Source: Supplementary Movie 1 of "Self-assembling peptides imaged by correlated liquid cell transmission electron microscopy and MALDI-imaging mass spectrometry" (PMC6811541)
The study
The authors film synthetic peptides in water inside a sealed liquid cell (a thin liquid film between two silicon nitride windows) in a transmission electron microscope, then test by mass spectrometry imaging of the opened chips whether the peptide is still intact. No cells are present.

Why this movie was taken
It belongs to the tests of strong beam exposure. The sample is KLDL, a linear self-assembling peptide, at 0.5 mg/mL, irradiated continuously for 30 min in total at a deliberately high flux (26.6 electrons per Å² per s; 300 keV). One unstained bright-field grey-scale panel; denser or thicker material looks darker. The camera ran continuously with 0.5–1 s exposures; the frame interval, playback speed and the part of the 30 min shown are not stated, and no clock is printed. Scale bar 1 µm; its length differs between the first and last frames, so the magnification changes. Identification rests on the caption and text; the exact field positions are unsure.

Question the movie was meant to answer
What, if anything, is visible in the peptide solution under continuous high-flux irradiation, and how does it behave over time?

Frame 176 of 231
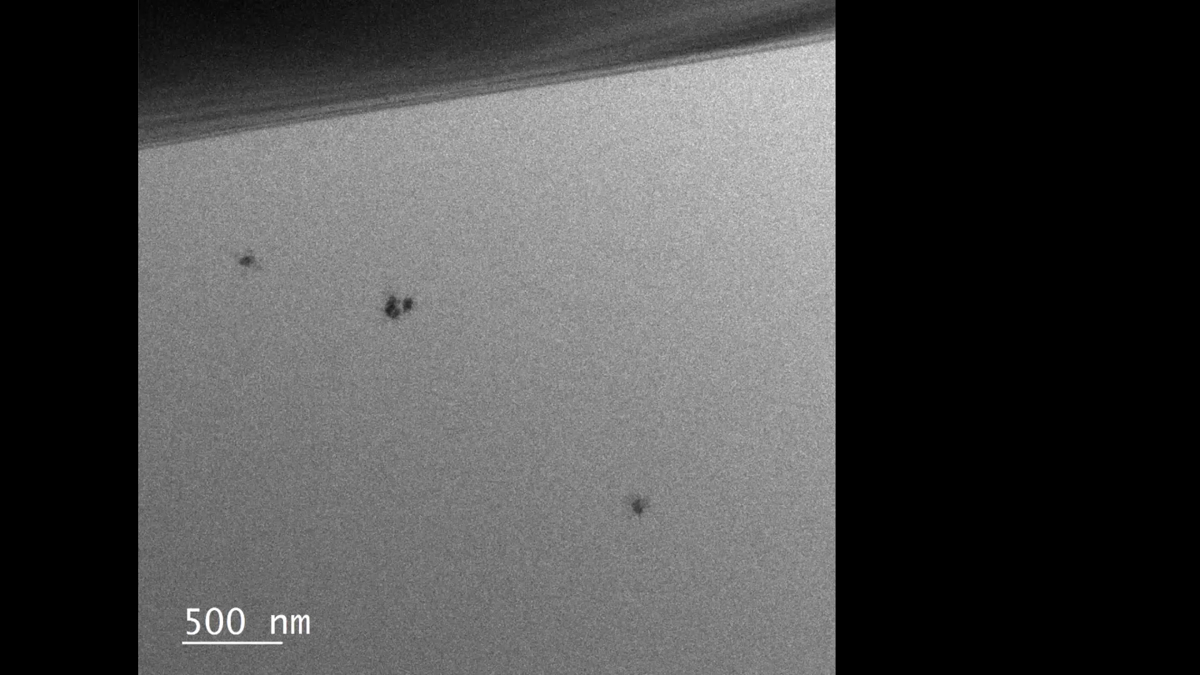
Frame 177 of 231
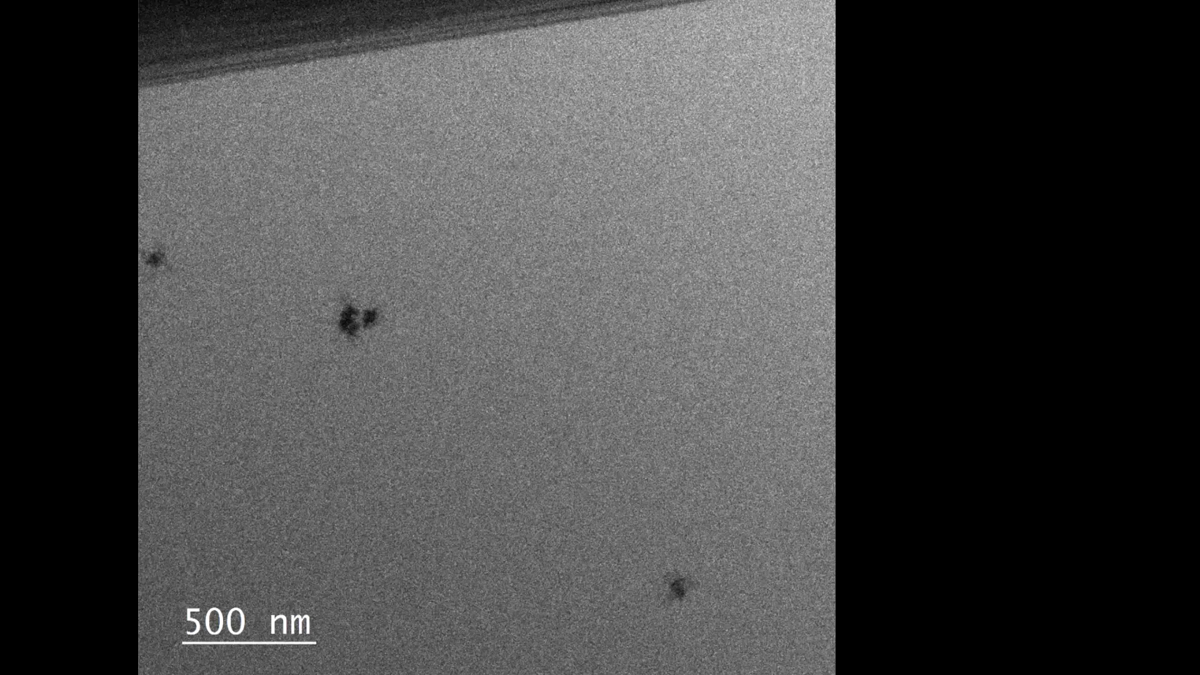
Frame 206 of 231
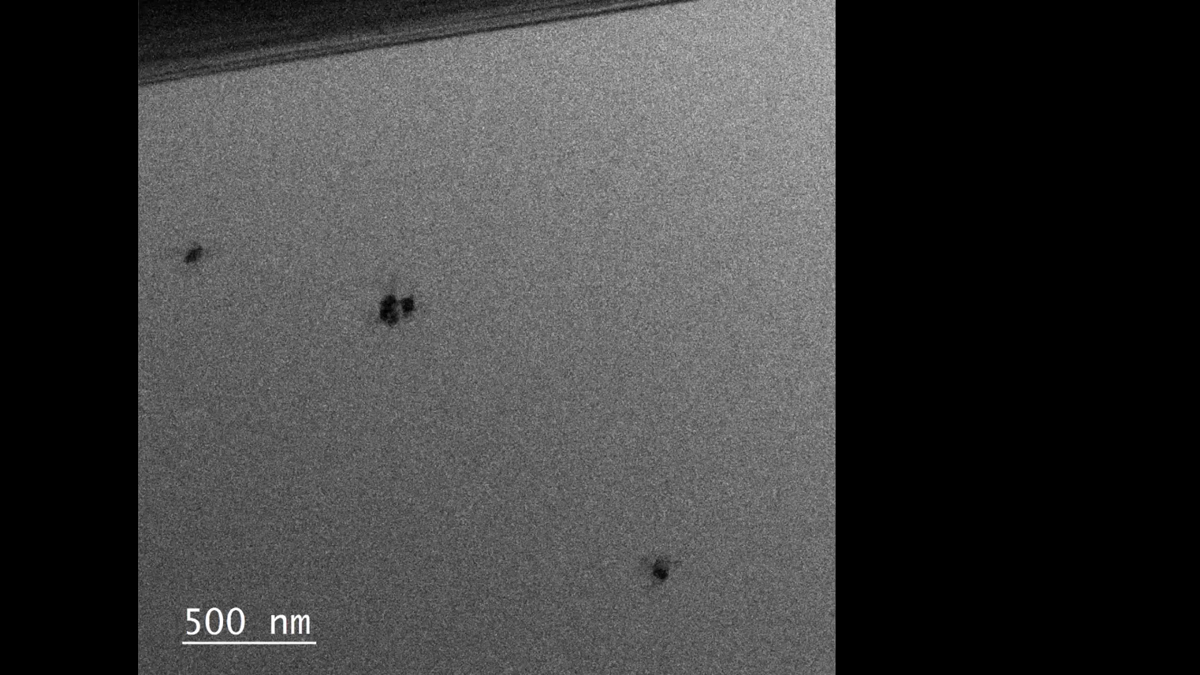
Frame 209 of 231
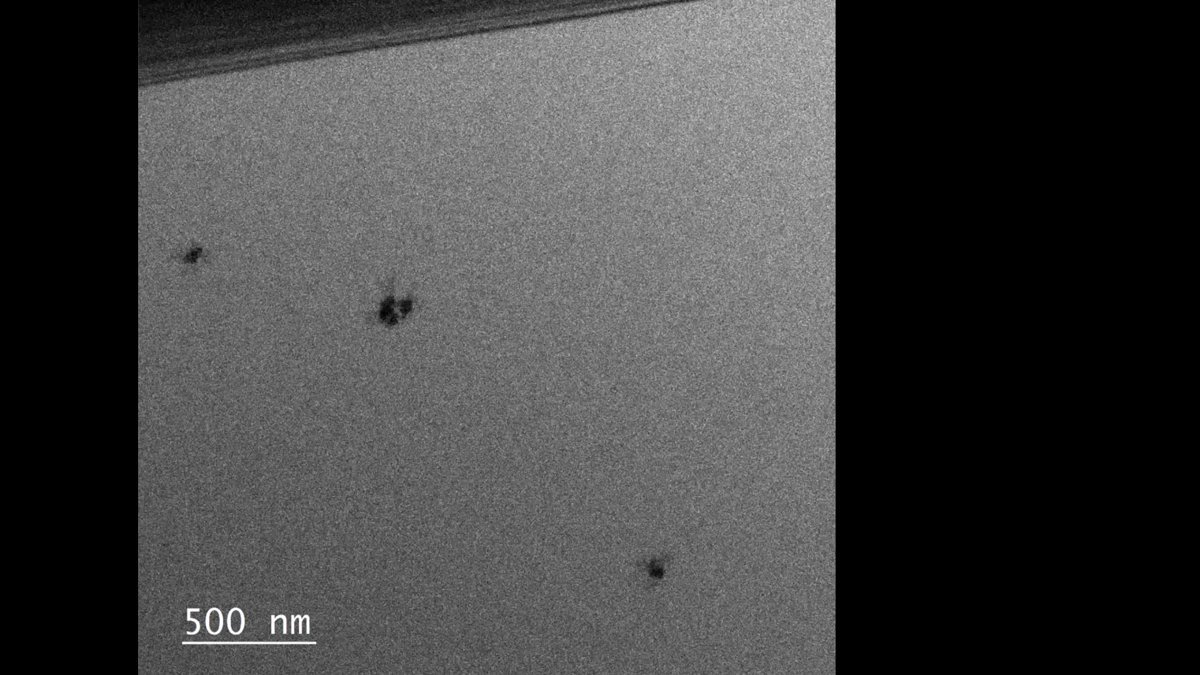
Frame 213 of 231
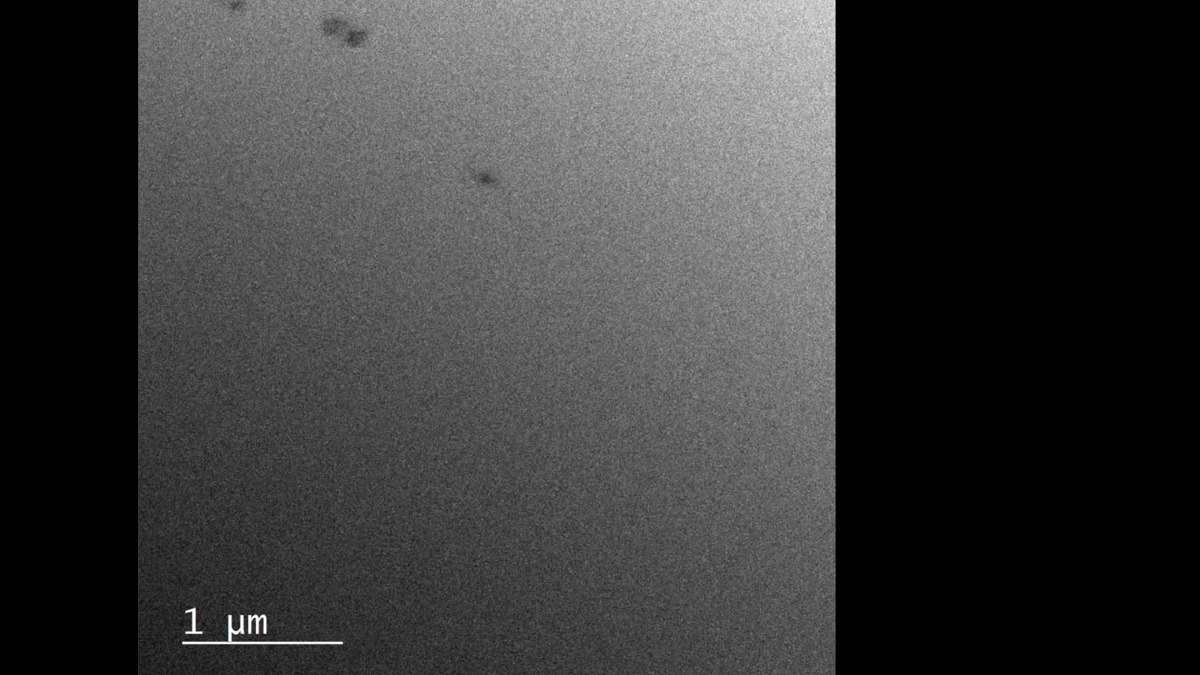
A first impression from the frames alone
One aggregate goes from rocking to large intermittent excursions while its neighbours stay nearly fixed, after the magnification rises. The frames show this body turning and creeping by tens of nm in frames 154-169. After the zoom at frames 170-177, its distance from the cluster falls from about 1.6 to 1.4 µm, including one jump of roughly 200 nm, a partial return and a pause. The star and cluster keep their spacing to within about 30-40 nm, so stage motion cannot explain it. Mobility seems to escalate with time. A beam condensed at higher magnification (not stated) could have raised the local flux, so beam charging or bond scission may be breaking one anchor at a time. Ordinary weak or patchy adhesion on silicon nitride is the simpler alternative. The motion is seen; the cause is inferred.

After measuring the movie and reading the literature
One clump hops between sticking places
In a strongly irradiated peptide solution, one of three clumps in view hops in steps of about 40 to 200 nanometres while two stay nearly put; smaller hops by other clumps also occur before the zoom, and an indirect noise measure shows no clear sign that the zoom made the beam denser.

What cannot be tested comes first: the movie has no timing, no flux for each magnification and no beam-off images of these clumps. Supplementary Table 1 lists such KLDL structures only after 30 minutes of continuous high flux. The cause of the motion is therefore inference.

The motion itself is real in 1 of the 3 clumps in view. Relative to a two-lobed cluster, the third clump lies 1556-1593 nm away before the zoom, then 1588 nm at frame 177, 1541 at 196, 1345 at 199 and 1399 at 209. It makes four steps of 41, 64, 199 and 50 nm against a median of 7; the star never steps more than 15 nm. Drift or scaling cannot move one clump of three. The star does creep by about 40-50 nm across the zoom.

The largest step is less clean than it looked. Frames 197-198 repeat 196, frames 200-202 repeat 199, and brightness changes abruptly between them, so its duration is unknown.

The proposed cause, a denser beam after the zoom, is not supported. Contrast-to-noise over the same physical area was 143, 141 and 145 at three magnifications, while averaging two frames raised a related measure 1.3-1.6-fold. This is a proxy in compressed video; another version gave 80-84 before and 82-92 after, so a modest rise remains possible.

Hopping also precedes the zoom, in 2 of 17 tracked clumps. One of a close pair moves about 75 nm, rests, then moves about 115 nm the other way, while its partner stays within steps of 11 nm; another creeps with steps up to 42 nm. A further clump appears at the edge within one frame and stays. Against this reading, none of the interior clumps moved 199 nm in one step, and the third clump itself hopped only after the zoom. In Movie 2 the steps reach 50-64 nm; Movie 3 shows no pinned hopping that I could establish.

Weak, uneven sticking to a silicon nitride window, perhaps eased by steady charging, is the simplest account. Loosening by accumulated dose is not excluded but rests on one clump.

The source paper already says the particles 'move rapidly', probably from charging, and marks two in Fig. 5a-c; Fig. 6 and the supplement text add no motion analysis. Trapping with long jumps is known for micelles at these windows (PMC8023318), and occasional hops for gold nanorods at 30 e/A2/s (PMC13235647). Only the material is new here, with one untimed example.

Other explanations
1. Zoom-raised flux breaking anchors one by one: about 0.07. For: all four large B steps follow the zoom; steps reach 199 nm only there. Against: no clear rise in the flux proxy (a beam condensed to hold counts per pixel would give about 2.5x); 2 of 17 bodies hop before the zoom; 2 of 3 bodies in the same beam do not hop; sizes are not monotonic.
2. Window charging at steady flux as the dominant force: about 0.15. For: the authors' own suggestion; flux-dependent trapping of micelles. Against: close partners behave differently. Not separable from patchy adhesion, which it may assist.
3. Accumulated dose loosening the body at constant flux: about 0.1. For: B hops late. Against: one body; hops also occur early in the movie.
4. Drift, scale change or tracking error: about 0.02. Against: stable S-C and visible displacement in crops.
Separate question, not a rival cause: whether the frame-199 'jump' was really several slower moves hidden in a recording gap: about 0.6.

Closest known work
Nearest: PMC8023318 (opened by passages; shares N. C. Gianneschi with the source work, from Northwestern). Micelles at silicon nitride windows alternate trapping and long jumps; binding sites, window charging and weakened hydrogen bonding are proposed; higher flux (1.6-5.6 e/A2/s) gives fewer and shorter trapping events. Same: soft bodies, stop-and-go motion, proposed mechanism. Differs: micelles, lower flux, timed statistical trajectories. Left as new: only the material (branched peptide-damage aggregates) and one untimed example.
PMC13235647 (opened by passages): PEG-coated gold nanorods on silicon nitride at 30 e/A2/s, confinement with occasional hops and mobile-immobile switching set by surface sites and ions. Same: similar flux, hopping without a flux change. Differs: rods, statistics.
PMC3502471 (opened by passages): gold particles and clusters fixed, displacing or rotating; motion suppressed by the window.
PMC6811541 (source, opened): rapid motion already reported and attributed to charging.
PMC12954370, PMC12238262: search results only, not opened.

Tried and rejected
- Automatic tracking gave a 300 nm excursion at low magnification; images showed an identity swap between two close bodies. Replaced by seeded tracking, giving moves of about 75 and 115 nm.
- The 110 nm step at (540,602), frame 13, is probably merging of an adjacent pair; not used.
- Frames 171 and 210 have a scale bar that does not match the image (S-C 978 and 597 nm); excluded. Pair 174-175 in the flux proxy (47.6) lies inside the zoom; excluded.
- Main movie 221-229, track (823,182), lies on the window border; artefact.
- Movie 2, frames 65-66: 78-149 nm steps coincide with field relocation; the first run for frames 82-150 had unreliable drift, so pairwise distances were used.
- B's integrated darkness varies (20,000-30,000) with display scaling; not read as growth.
- Grey level is auto-scaled and was not used as flux.
- The arriving body (frame 56) is cut by the frame edge, so its travel distance is unknown.

